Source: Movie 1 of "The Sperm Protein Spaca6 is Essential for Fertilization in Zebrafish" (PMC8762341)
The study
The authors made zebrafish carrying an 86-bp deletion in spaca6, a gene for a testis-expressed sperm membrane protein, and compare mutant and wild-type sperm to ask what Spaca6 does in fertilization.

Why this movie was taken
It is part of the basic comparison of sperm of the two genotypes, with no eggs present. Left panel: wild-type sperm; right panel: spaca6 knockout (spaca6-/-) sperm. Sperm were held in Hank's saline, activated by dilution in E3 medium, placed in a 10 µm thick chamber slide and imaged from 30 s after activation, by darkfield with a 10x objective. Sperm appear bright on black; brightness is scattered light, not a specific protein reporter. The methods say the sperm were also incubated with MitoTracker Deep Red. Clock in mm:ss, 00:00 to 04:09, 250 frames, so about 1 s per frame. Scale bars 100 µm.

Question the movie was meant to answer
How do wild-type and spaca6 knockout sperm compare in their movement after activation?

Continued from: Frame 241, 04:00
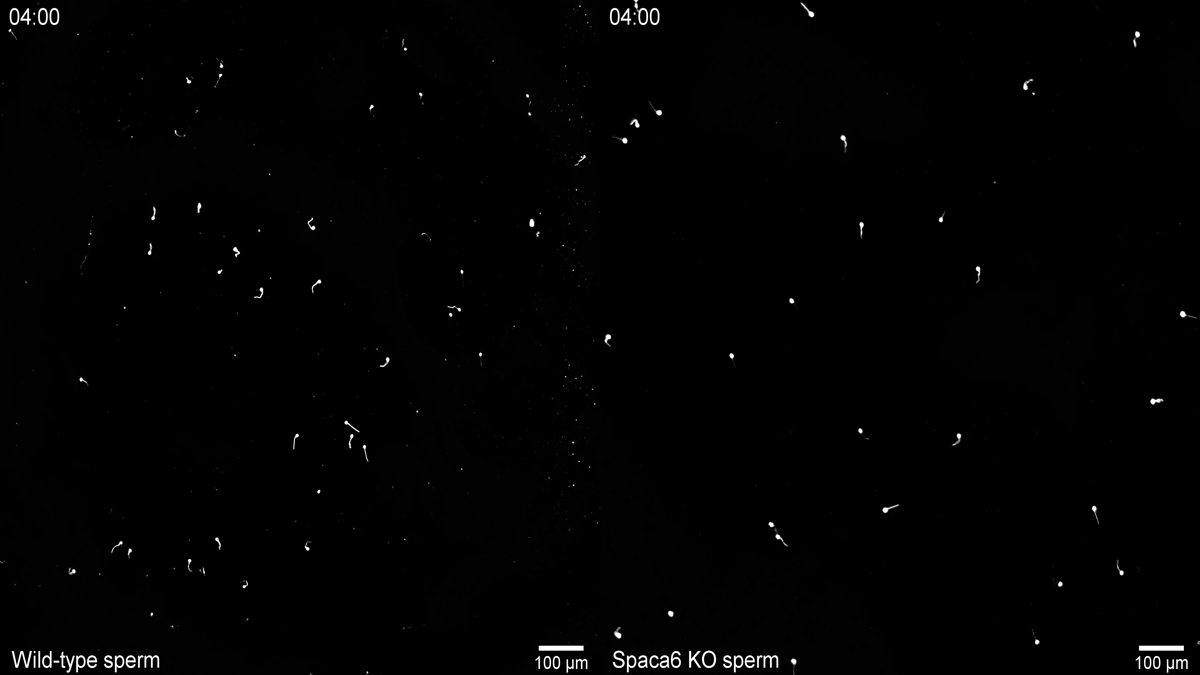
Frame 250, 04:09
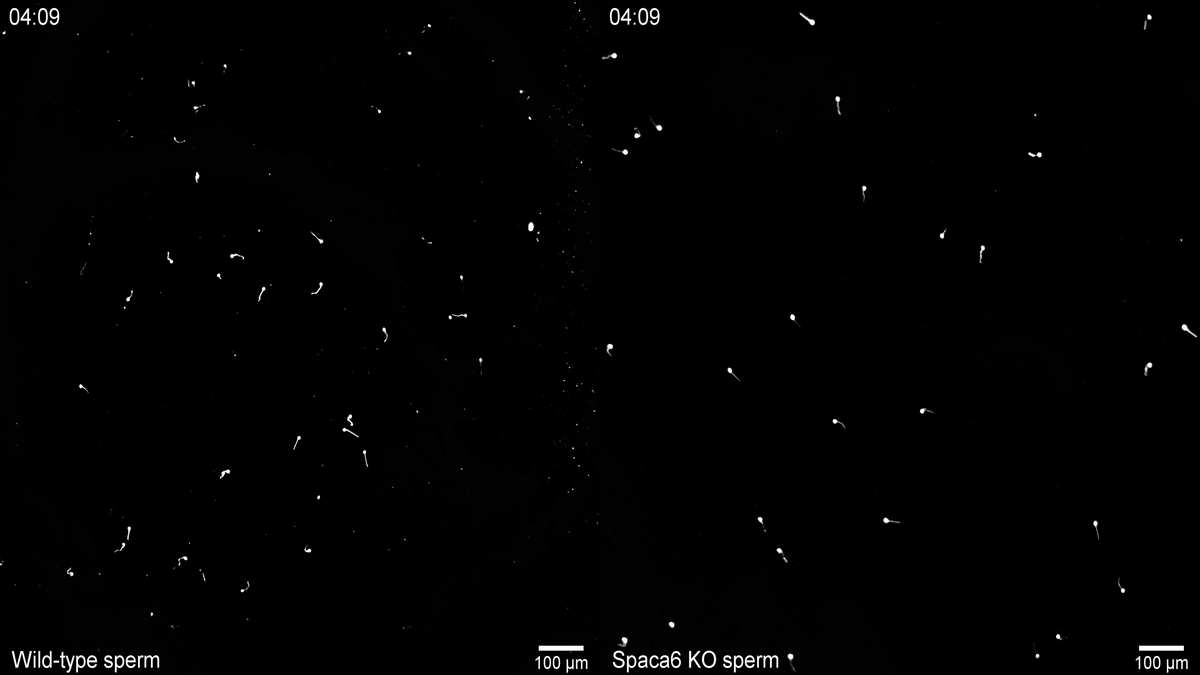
Many knockout sperm are still swimming at the end of the movie, about 279 s after activation, but at reduced beat output. The fastest tracked mutants reach roughly 15–18 µm/s after allowing for drift. Two upstream swimmers hold about 10–12, and others make only about 6–9. Bent tails and fairly even steps show that dynein-driven bending continues, so gradual ATP loss remains the likeliest cause of the slowing, though ATP is not measured.

Steering also persists: one mutant turns from downstream to across the flow, while another curves from upstream to across it, probably through asymmetric beats. A third swings its head from side to side as it advances slowly. A close mutant pair separates.

Two wild-type sperm make about 17–20 µm/s and three others 10–14, while straight-tailed neighbours barely move, so wild type ends in much the same state. Overall, Spaca6 appears dispensable for starting, sustaining and steering motility, although subtle differences would need more fields and animals. Any fertilization defect would therefore more likely arise at the egg, which this movie does not test.

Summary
Zebrafish sperm swim when dynein motors use ATP to bend the flagellum. From other work, release into a dilute medium hyperpolarizes the cell and raises calcium, starting a beat that lasts a few minutes (PMC4749565). The movie begins about 30 s after activation, so it misses the onset. Sperm of both genotypes swim head-first with bent or smeared tails beside straight-tailed cells that drift or barely move. After allowing for drift, the median tracked swimmer makes about 27 µm/s in the knockout and 22 in wild type during the first minute, about 16–17 in both from 02:35 to 03:28, and about 12 in both at the end. The fastest cells of each genotype reach about 30 early and 18–20 by 04:09. Falling ATP is the likeliest cause of this shared slowing but is not measured. Knockout sperm cross one another and drifters without visible sticking, turn throughout, and sometimes stop, start or change speed abruptly.

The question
Largely answered for swimming ability. Knockout sperm clearly swim, steer and stay motile to about 279 s after activation: 00:32–01:14 shows propulsion against the drift at 23–31 µm/s, 01:42 a broad U-turn, and 04:00–04:09 swimming that persists while slowing. Wild-type tracks overlap them throughout and fade in parallel, so there is no motility defect that could obviously explain infertility, and Spaca6 is not required for swimming. The movie cannot show equality. It has one field per genotype with different flow and density, and onset is missed. The share of tracked cells that swim differs, but not in a consistent direction: at first about a quarter in the knockout and over half in wild type, and by the middle and later parts roughly 40–50% in both, with small numbers. It does not test fertilization; any fertilization defect would more likely lie at the egg.

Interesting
First, straight-tailed knockout drifters began swimming near 00:31, 01:17, 01:30, 01:48 and 02:40. Two of them, at 01:17 and 02:40, had drifted since the movie began. A knockout swimmer stopped near 02:42 and restarted at 02:59, and a still wild-type sperm began moving near 03:48. Flagella can rest with usable ATP. I am confident of these events, not of the cause: delayed activation, a calcium change or release from the wall. Calcium and ATP reporters with high-speed imaging in non-stick chambers, in both genotypes, would test this.

Second, slow swimming can be a reversible state. One knockout sperm crept at about 9 µm/s from 00:50 to 02:51, then jumped to about 27, while the 02:40 starter faded to about 5 within 80 s. Speed alone is therefore a poor gauge of energy in a single cell. Tracking single cells with an ATP reporter and flagellar waveform would separate low fuel from wall contact or a different beat.

Third, individual knockout sperm kept turning in one sense while others turned the opposite way (02:11, 04:00). Lasting beat asymmetry is likely, and calcium is known to increase it in zebrafish sperm (PMC4749565); swimming on opposite walls could explain the two senses. Three-dimensional tracking with calcium imaging would test this.

